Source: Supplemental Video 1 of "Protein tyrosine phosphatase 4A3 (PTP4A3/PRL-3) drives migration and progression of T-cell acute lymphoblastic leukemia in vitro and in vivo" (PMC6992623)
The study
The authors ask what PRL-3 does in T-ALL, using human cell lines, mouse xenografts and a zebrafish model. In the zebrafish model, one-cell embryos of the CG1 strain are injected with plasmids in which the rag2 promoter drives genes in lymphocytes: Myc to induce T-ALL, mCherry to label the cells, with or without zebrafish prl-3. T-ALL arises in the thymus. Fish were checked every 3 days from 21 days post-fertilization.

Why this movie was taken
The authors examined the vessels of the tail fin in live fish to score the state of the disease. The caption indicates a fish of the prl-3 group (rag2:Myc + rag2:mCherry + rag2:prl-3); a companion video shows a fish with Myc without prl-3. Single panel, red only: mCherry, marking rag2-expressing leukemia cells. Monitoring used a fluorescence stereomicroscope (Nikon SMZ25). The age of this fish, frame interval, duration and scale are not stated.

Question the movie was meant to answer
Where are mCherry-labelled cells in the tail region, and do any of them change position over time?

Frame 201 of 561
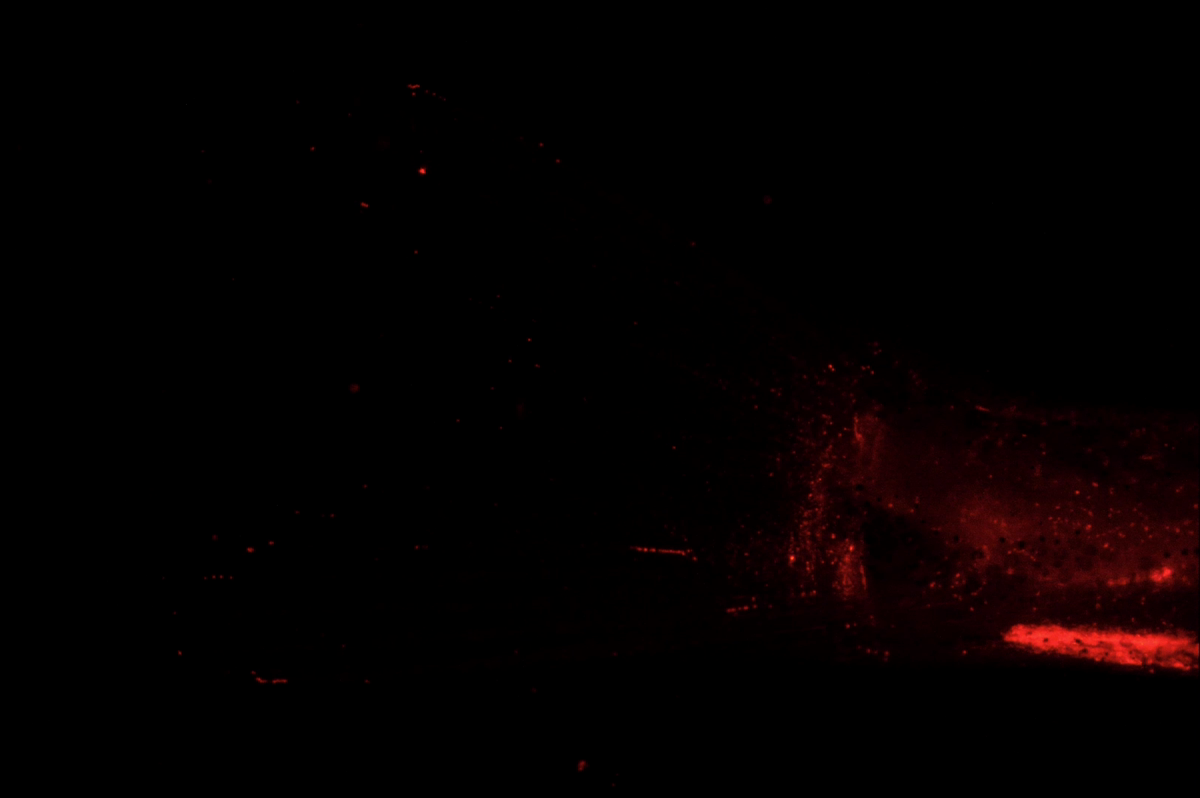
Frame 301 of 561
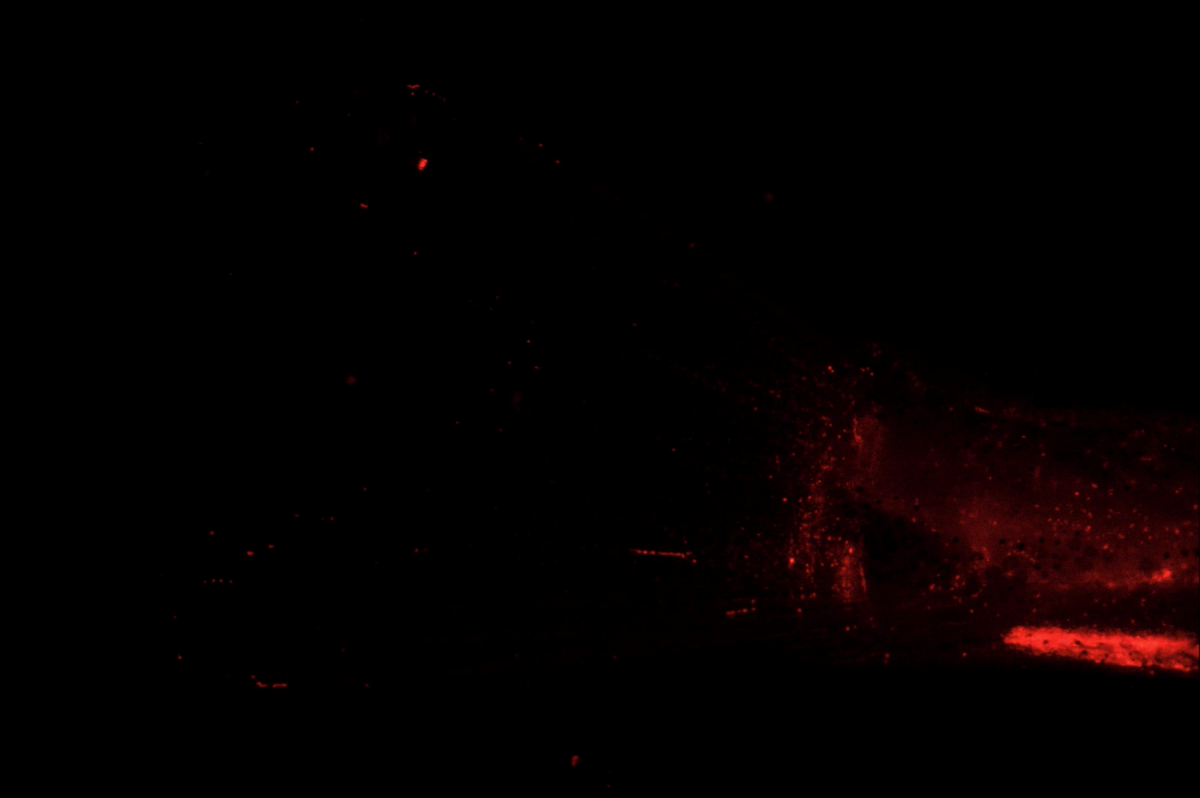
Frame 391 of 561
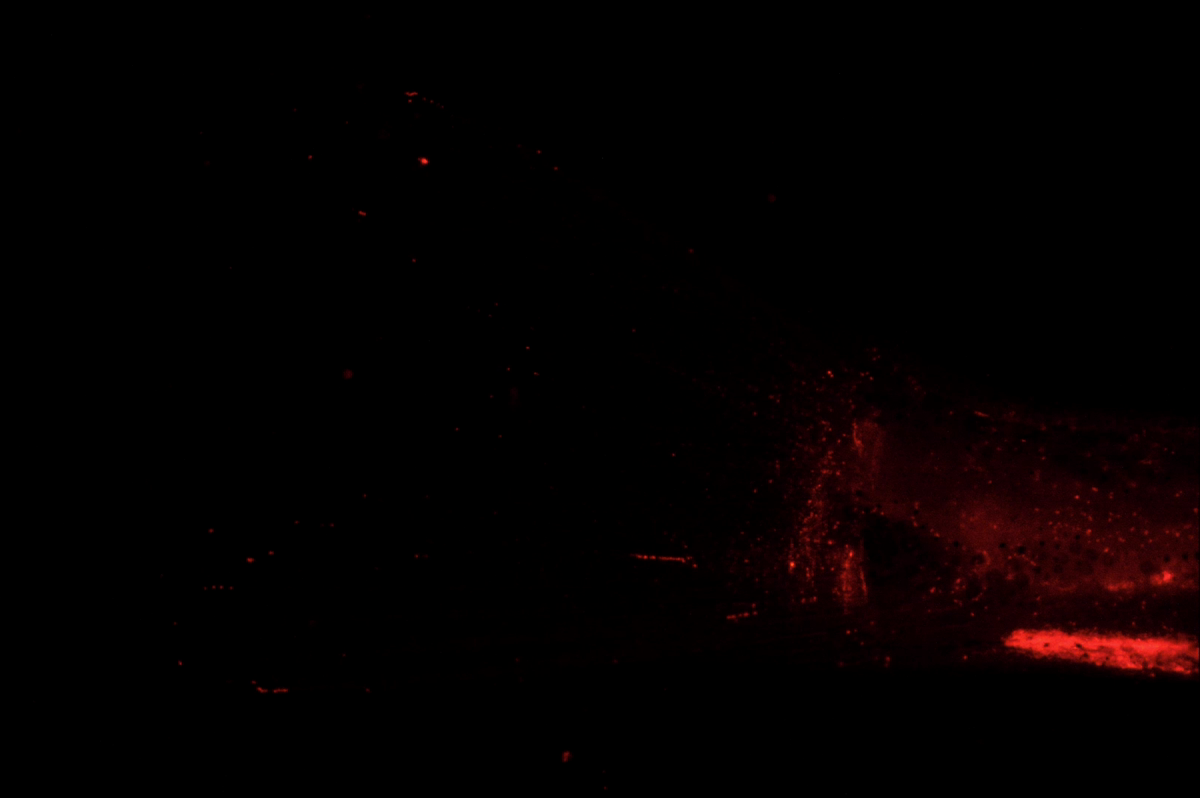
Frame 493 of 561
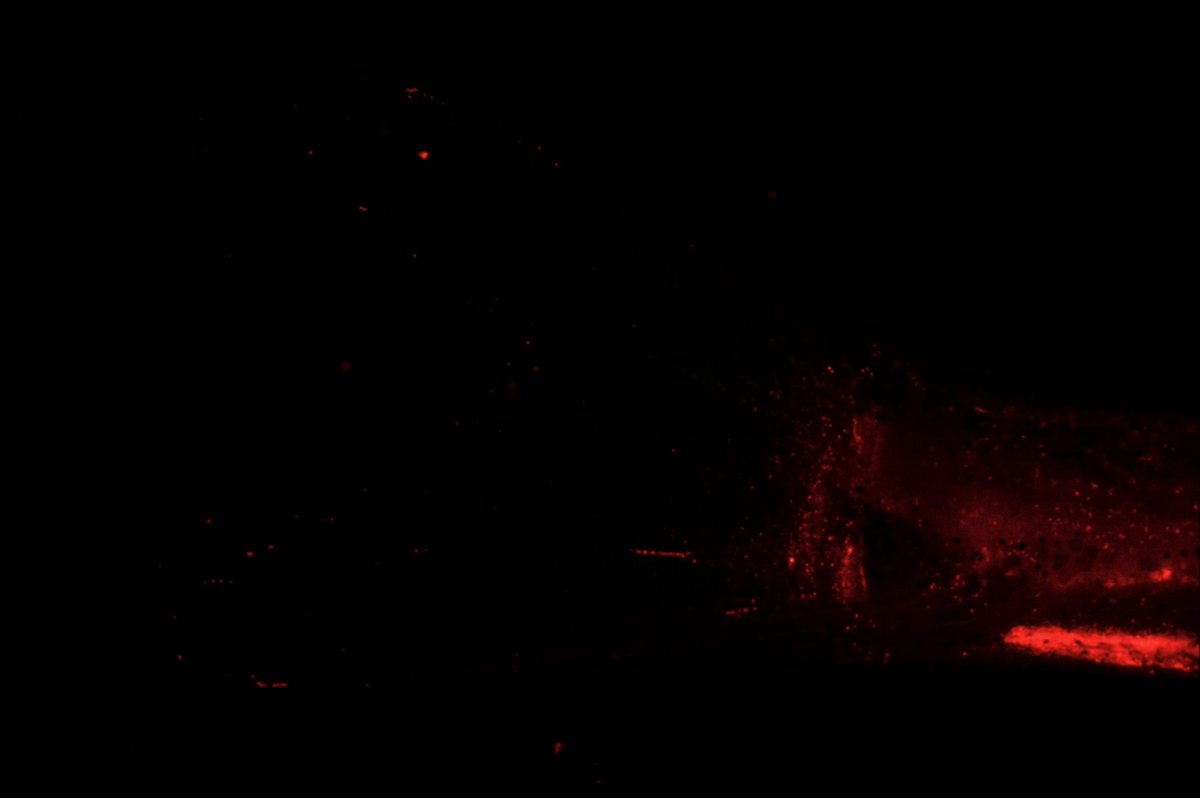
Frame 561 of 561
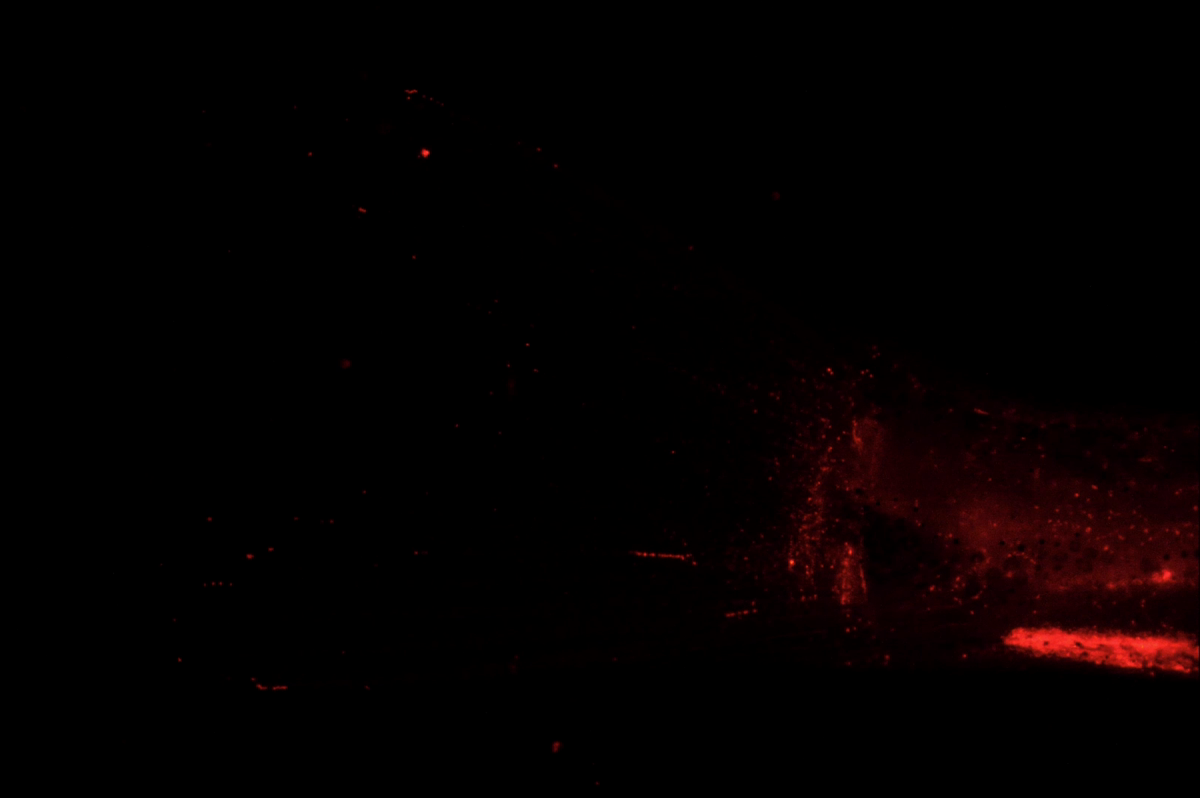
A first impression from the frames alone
Flow may slow before the cluster arrests, so the arrest could be a result of low flow rather than its cause. From the notes made during the movie, the oblique vessel carries fewer labelled cells around frames 461-493, and a cell in the return limb of the hairpin climbs less than one cell width per picture. The bright cluster moves down the arch only at about 501-521 and stays at its ventral end to frame 561. Slowing therefore comes first. The oblique vessel then falls to roughly 60% of its earlier rate, while the streak it feeds slows only slightly, which suggests a local change with other inputs still feeding the vein, rather than a uniform weakening of the heartbeat. Low shear is known to favour cell-wall contact and lodging. Inference: a local fall in perfusion could be what turns a circulating leukemia clump into a lodged one. Cell counts are small, and a changed picture interval could mimic slowing, though it should affect both vessels alike.

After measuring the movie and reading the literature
Flow slowed before a leukemia clump stuck
In one leukemic zebrafish tail, flow of leukemia cells in two small vessels had slowed before a single clump stuck, and four of four cells beyond it slowed two- to fourfold more around the time it stuck, but one event cannot show that weak flow made it stick.

One fish, one arrest: whether low flow causes lodging cannot be tested in this movie.

The movie shows the tail base of a fish with circulating T-ALL. Its 561 frames are 57 pictures. After registration, moving labelled cells trace an arch along the fin base, a looped hairpin at its ventral end, an oblique vessel to the stalk and a trunk stream.

Slowing did precede the arrest in two vessels. The oblique vessel usually ran near 20 px per picture, then 11 at frames 461-511 and 8 at 511-561. The hairpin had run near 29 at frames 251-321 and about 5 from frame 381; one cell was followed through that change. The trunk fell by 25-35%. The clump came down the arch and stopped at the hairpin mouth at frame 521, staying within about a pixel to the end. A changed picture interval cannot give such unequal changes, though a modest systemic contribution remains possible.

Much speaks against weak flow as the reason. The hairpin ran at 6-10 early in the movie with no lasting arrest, and at least two comparably bright objects were inside it then and did not stay. At frames 441-471, four of four tracked hairpin cells sped up. In the limb where the clump stopped, two of two cells moved 7-19 px per picture until shortly before. The clump itself moved 10-19. Cell numbers in the oblique vessel fell, but only to values seen earlier.

Around the arrest, four of four tracked cells further round the loop fell from 3.3-9.2 to 0.5-0.7 px per picture, recovering to 0.8-3.3. One dropped a step early, and a small labelled cell ahead of the clump had already stopped. The clump, that cell, or a wider change seen as slight slowing in the other vessels may each contribute. "Result rather than cause" is therefore too exclusive.

The simplest account is that a large clump wedged at a narrow mouth during one of several slow periods. The lumen is not visible, so wedging is inferred.

The source paper uses the video to show that cells circulate; its zebrafish figure and the supplementary figures neither report nor plot speed or arrest. The companion movie has no labelled cells travelling in vessels and cannot test this. Size-restricted arrest in adult zebrafish (PMC5613480) and flow-dependent arrest are established. What is left is a single same-vessel record around one leukemia clump's arrest. A useful test would record red cells and vessel walls through many arrests and compare flow beforehand with random times.

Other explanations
Not exclusive.
1. Size wedging at the hairpin mouth, earlier slow flow coincidental. For: the clump (area 46-67, 12-14 px long in k51-52) is in the top few percent by area of objects in the hairpin (median 12, maximum 58, n=151); PMC5613480 ascribes arrest in adult zebrafish mainly to size. Against: two comparably bright objects passed; lumen width not visible. About 0.45.
2. Pile-up behind the small cell that stopped at k50-51. For: order and position. Against: a gap of about 16 px, and cells beyond it still moved 3-5 px at k50-51. About 0.25.
3. Low flow made the clump lodge (first reader). For: order in 1 of 1 event. Against: earlier slow phases without lasting arrest, hairpin speed-up at k44-47 in 4 of 4 cells, moving feeder. About 0.2.
4. Systemic change (heart, ventilation, anaesthesia). For: trunk down 25-35%; tissue jitter of about 3.5 px fell to 0-0.5 px from k52. Against: jitter was also low, about 1 px, at k26-33 when the hairpin was fastest; drops are unequal. About 0.3 as a contributor.
5. Changed picture interval alone. Against: hairpin fell about fivefold near f381-401 with a much smaller fall in trunk and oblique; later the oblique halved while hairpin and trunk fell about 20%. Under 0.03.
6. Ordinary intermittent flow in small fin vessels. For: stop-and-go in a neighbouring fin-base branch at k27-30 and k40-43 (one kymograph by eye) and repeated hairpin swings. Likely explains the earlier slowing, about 0.5.

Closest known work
Nearest opened: PMC5613480 (passages): melanoma cells flowing or arrested in live adult zebrafish, arrest ascribed mainly to size restriction. Same: arrest of tumour cells in small vessels of live fish. Differs: injected melanoma; no flow history before arrest in the passages read. What is left as new: one record of speeds in the same vessels before and after one T-ALL clump stops.
PMC8222393 (opened, passages): flow profiles permissive for tumour cell arrest in zebrafish embryos and channels. Differs: solid-tumour cells, embryo, average flow rather than one timed event.
PMC8636484 (opened, passages): low-velocity zones at bifurcations favour arrest. Differs: large vessels, simulation, channels, mouse; blood mononuclear cells did not arrest, which speaks against simple transfer to leukemia cells.
PMC8495265 (opened, passages): tumour clusters arrest in embryo tail vessels.
PMC8395146 (opened, passages): leukocytes may plug capillaries and reduce flow when vessels constrict; but plugging was infrequent there.
PMC3399386 (opened, passages): zebrafish T-ALL review; entry into vessels, not lodging.
PMC13197843, PMC8962364: search abstracts only, not opened.
Ten searches of openly licensed papers gave no closer match; Follain 2018 (Dev Cell) is known to me only through citations and was not read.

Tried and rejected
Hairpin correlation at k12-16 was ambiguous (zero lag, or about 25 px with evenly spaced cells); no stall is claimed. Hairpin f161-201 is poorly bounded (14, bootstrap 14-33). Oblique peaks in four early blocks were below shuffle; a three-picture linking check gave only 3 and 2 links after k46 (all 6-11 px) against broadly spread links earlier, some also at 6-11: consistent but thin. An automatic tracker failed; cell tracks were seeded by eye and refined to kymograph peaks. An apparent reversal in a side branch after k50 cannot be separated from overlapping vessels. No absolute speed is possible. The comparison of arrest against random times could not be run with one event. The first version of this report gave the cells beyond the clump as 3-5 px before arrest; the tracks say 3.3-9.2, corrected here.

